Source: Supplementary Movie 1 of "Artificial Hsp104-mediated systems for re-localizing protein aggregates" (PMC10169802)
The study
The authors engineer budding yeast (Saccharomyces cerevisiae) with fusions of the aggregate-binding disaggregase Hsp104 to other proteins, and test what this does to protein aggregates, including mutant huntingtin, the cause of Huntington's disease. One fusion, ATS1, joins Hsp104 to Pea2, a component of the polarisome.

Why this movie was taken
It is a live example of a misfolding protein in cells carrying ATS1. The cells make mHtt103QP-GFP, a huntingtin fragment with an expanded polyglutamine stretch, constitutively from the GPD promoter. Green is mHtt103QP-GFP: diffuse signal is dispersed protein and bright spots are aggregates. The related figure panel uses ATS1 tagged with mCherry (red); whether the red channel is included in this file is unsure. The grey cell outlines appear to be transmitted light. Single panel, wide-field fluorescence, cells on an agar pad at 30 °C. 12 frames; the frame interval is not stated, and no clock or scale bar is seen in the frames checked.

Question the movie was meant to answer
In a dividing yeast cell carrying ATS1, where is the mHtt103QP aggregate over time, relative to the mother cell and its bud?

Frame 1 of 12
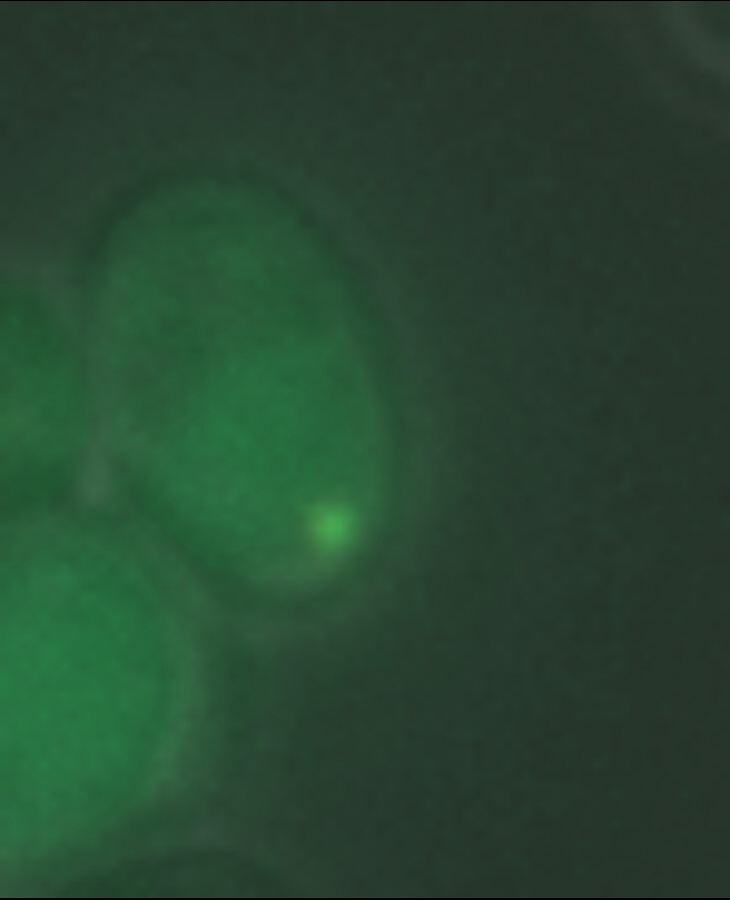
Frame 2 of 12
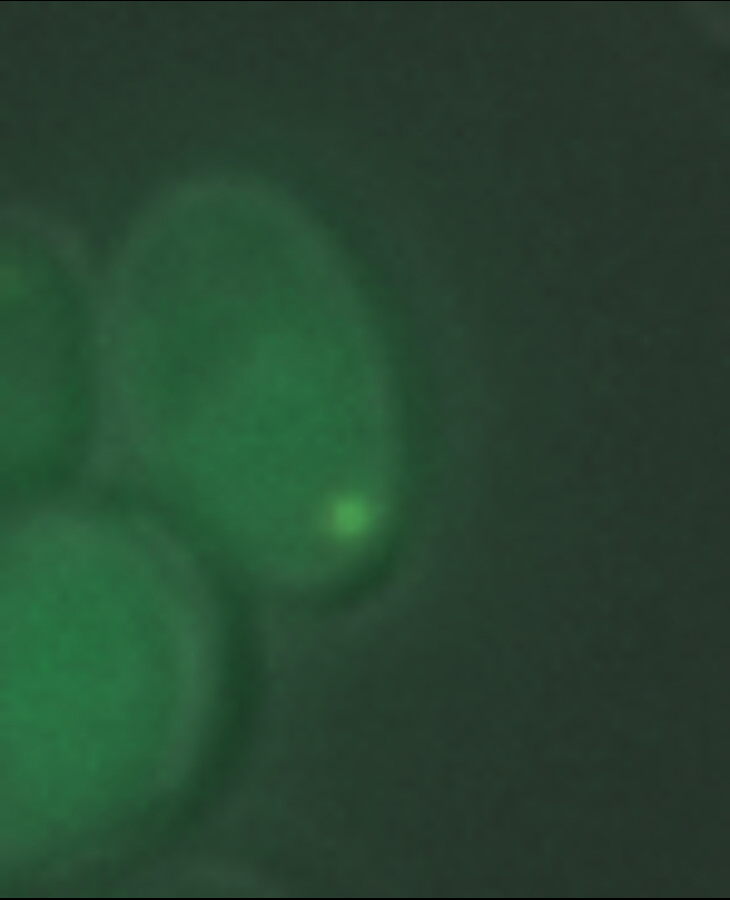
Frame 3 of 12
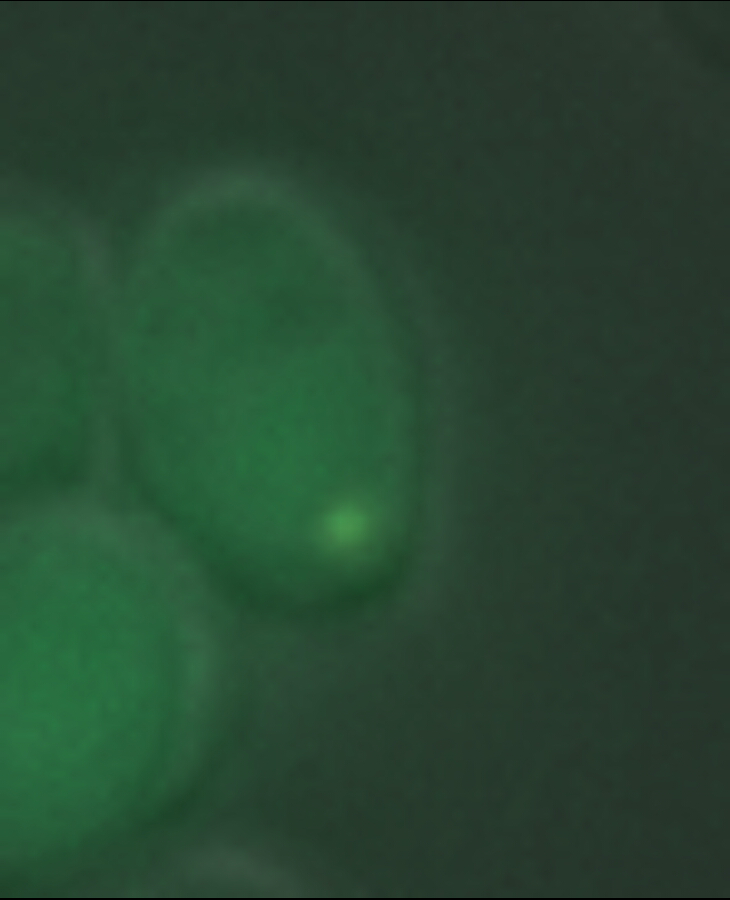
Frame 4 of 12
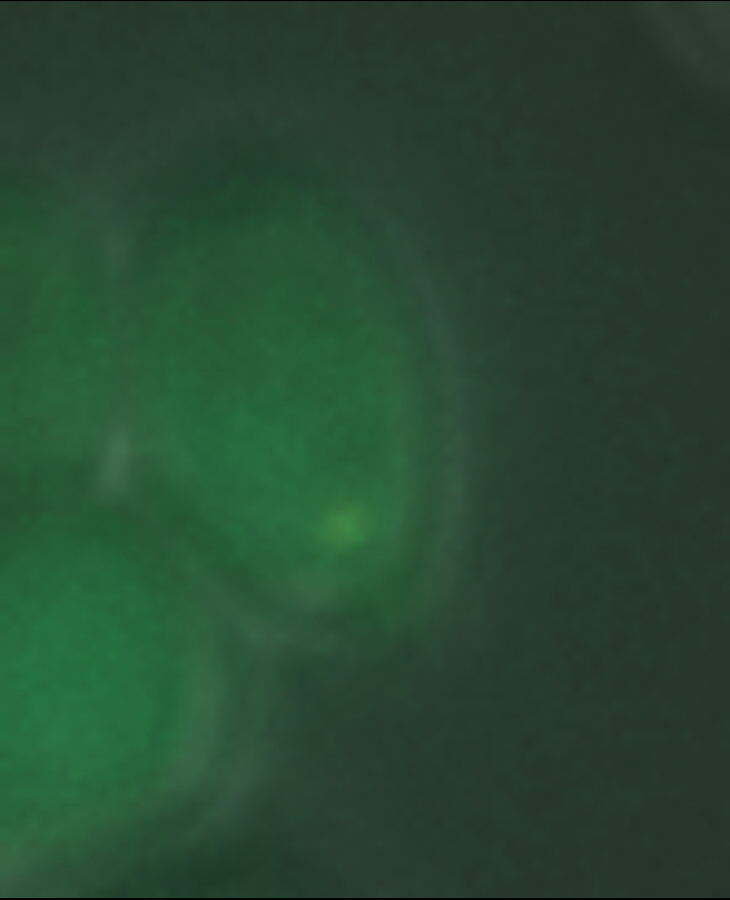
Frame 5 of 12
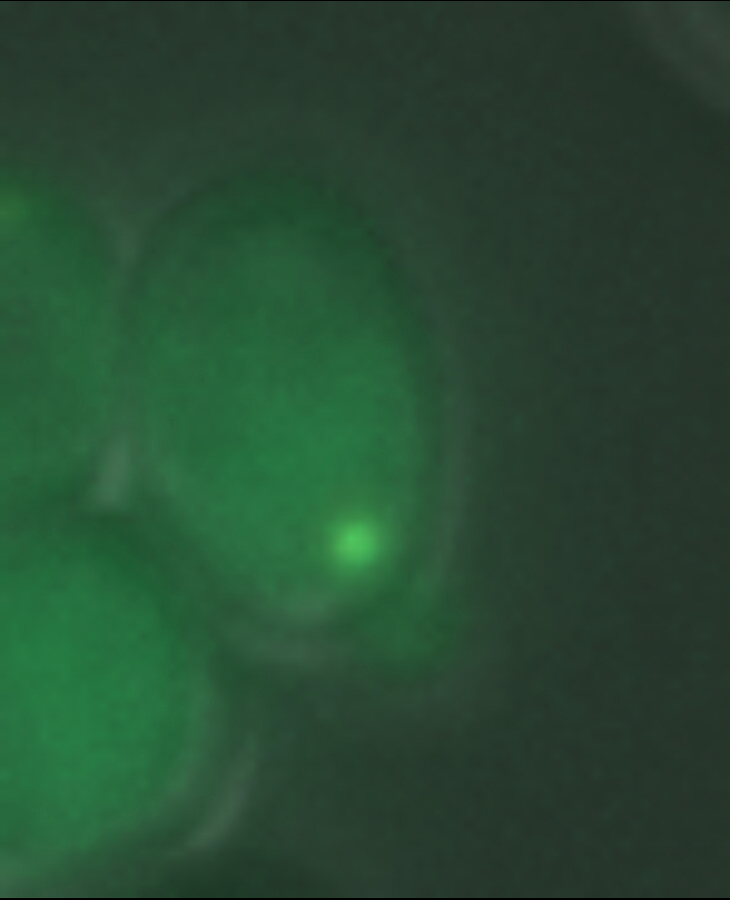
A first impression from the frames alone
The aggregate occupies the future budding corner before any bud is clear. Seen in frames: the aggregate already sits at this end in frame 1. A haze appears just beyond it in frames 4-5, and a definite bud stands there in frame 6. Inference: ATS1 on the aggregate may hold it at an early polarity site. A less expected alternative is that an aggregate loaded with Pea2 biases where polarity is established, so that it helps choose the bud site. Chance, a previous division site, or crowding by a vacuole could also place it there.

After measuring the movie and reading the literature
Protein clump waits near the future bud
In the one yeast cell that could be followed, a protein clump fitted with an engineered link to the growth machinery already sat at the end where the bud later formed, at least three frames before any bud showed; the likeliest reason is that the growth site was already chosen and the link tied the clump to it.

What cannot be tested comes first. There is one movie and one cell that can be followed (1 of 1). It has no polarity marker, no bud-scar stain, no view of the previous division and no ATS1-free control. Whether the aggregate followed the bud site or influenced it is therefore untested.

What is seen is sound. The aggregate lies near one end of the mother from frame 1 and stays there. Signal beyond it matches control directions in frames 1-3, is marginal in frame 4 and is clearly a bud in frame 5, one frame earlier than the first reader said. A first segmentation put aggregate and later bud within 8 degrees. A better ellipse fit gives 0-11 degrees in the image and 11-18 degrees relative to the mother's own axis. So the aggregate shares the end and side of the future bud but does not mark it exactly. It also sits at 0.76-0.84 of the cell radius before the bud is clear, near the cortex rather than measured as docked on it. Focus changes make brightness uninformative.

The ordinary explanation is that the growth site was already marked and ATS1 tied the aggregate to it through polarisome, Myo2 and actin cables. The source paper nearly says so. Its schematic puts the aggregate at the polarisome of a barely formed bud, and one still shows ATS1 beside Spa2 in an apparently unbudded cell. In four of four clearly readable small-budded cells with an inclusion in the mother, found by eye, it lay on the bud side. Against over-reading this, one of three budded cells in the Myo2 mutant panel also has an inclusion by its bud although the Pea2 link is broken. Chance or a leftover position from the previous division thus remain real rivals.

Timing does not rescue the stronger idea. If the interval is 5 minutes, as the resemblance of frames 9-12 to Fig. 1j suggests, frame 1 is about 20 minutes before the definite bud. Half of control cells show active Cdc42 by 12 minutes before emergence, and haploids set the axis earlier, beside the last division site. Recruiting Cdc24 or Bem1 can move a bud, but Pea2 is not known as such an activator (established knowledge).

Left as new is only the order in time in one cell, shown by the movie and not described in the text read. The useful test is many cells with a polarity marker, with and without Pea2 in the fusion, in rsr1 mutants.

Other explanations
Left over from the previous division (about 30%, overlaps with the best explanation): ATS1 may have stayed by the old neck, and BY4741 is a MATa haploid that would bud beside it. For: explains position and stillness. Against: nothing seen; the previous division is before frame 1 and no scar is visible. Untested.

Chance or cell shape (about 20%): a random direction falls within 18 degrees of the bud 10% of the time in two dimensions (36/360, inference), more if aggregates favour poles. For: one cell, published because transfer succeeded; in the Myo2-R1419D panel, where the Pea2 link is broken, 1 of 3 budded cells still shows an inclusion beside its bud. Against: held for five frames; similar stills in the paper.

Pea2-loaded aggregate biases bud-site choice (about 4%): For: local recruitment of Cdc24 or Bem1 shifts bud position; the discarded Hsp104-Myo2 fusion often gave two buds, which may be a division defect. Against: Pea2 is a polarisome component, not a known Cdc42 activator (established knowledge); no growth defect with ATS1; the aggregate is off the cortex and 11-18 degrees off the bud.

Hidden bud already present in frames 1-3 (under 10%): no excess signal by a measure that finds the bud in frames 5-6; a bud directly above or below focus is not excluded.

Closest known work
Nearest: PMC10169802, the source paper (opened). Same: schematic 1c and Supp. Fig. 1c already place ATS1/aggregate at the polarisome at or before budding. Left as new: only the pre-bud time order in one living cell, visible in the movie but not described.
PMC5536948 (opened): light recruitment of Cdc24 or Bem1 biases bud site, measured as target-to-bud angle. Same test design; differs in using polarity activators, not an aggregate or Pea2.
PMC7328677 (opened): haploid axial budding and two-step Cdc42 polarisation in G1; the ordinary rule for bud position; no aggregates.
PMC4117435 (opened): Htt103Q foci associate with actin cables and Myo2/Cmd1; same machinery, but about retention in the mother. It cites Liu et al. 2010 on the polarisome and aggregates, not opened.
PMC8824340 (abstract only): Spa2 feedback in focal polarisation during mating. PMC10617600 (abstract only): axial landmark, septins and Cdc42.

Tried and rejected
First watershed merged cells. Seeded threshold segmentation gave 1-8 degree agreement but leaked in frames 5 and 7-9; my first report relied on it. An unconstrained ellipse fit failed in 7 of 12 frames. The constrained ellipse fit held in all 12 and weakened the agreement to 11-18 degrees in the cell's own frame. A separate ATS1 signal in the red channel could not be argued. Spot brightening in frames 4-6 as growth: rejected, focus changes. Neighbour aggregate as a second case: bud not in view. Bud first definite at frame 6: revised to frame 5.

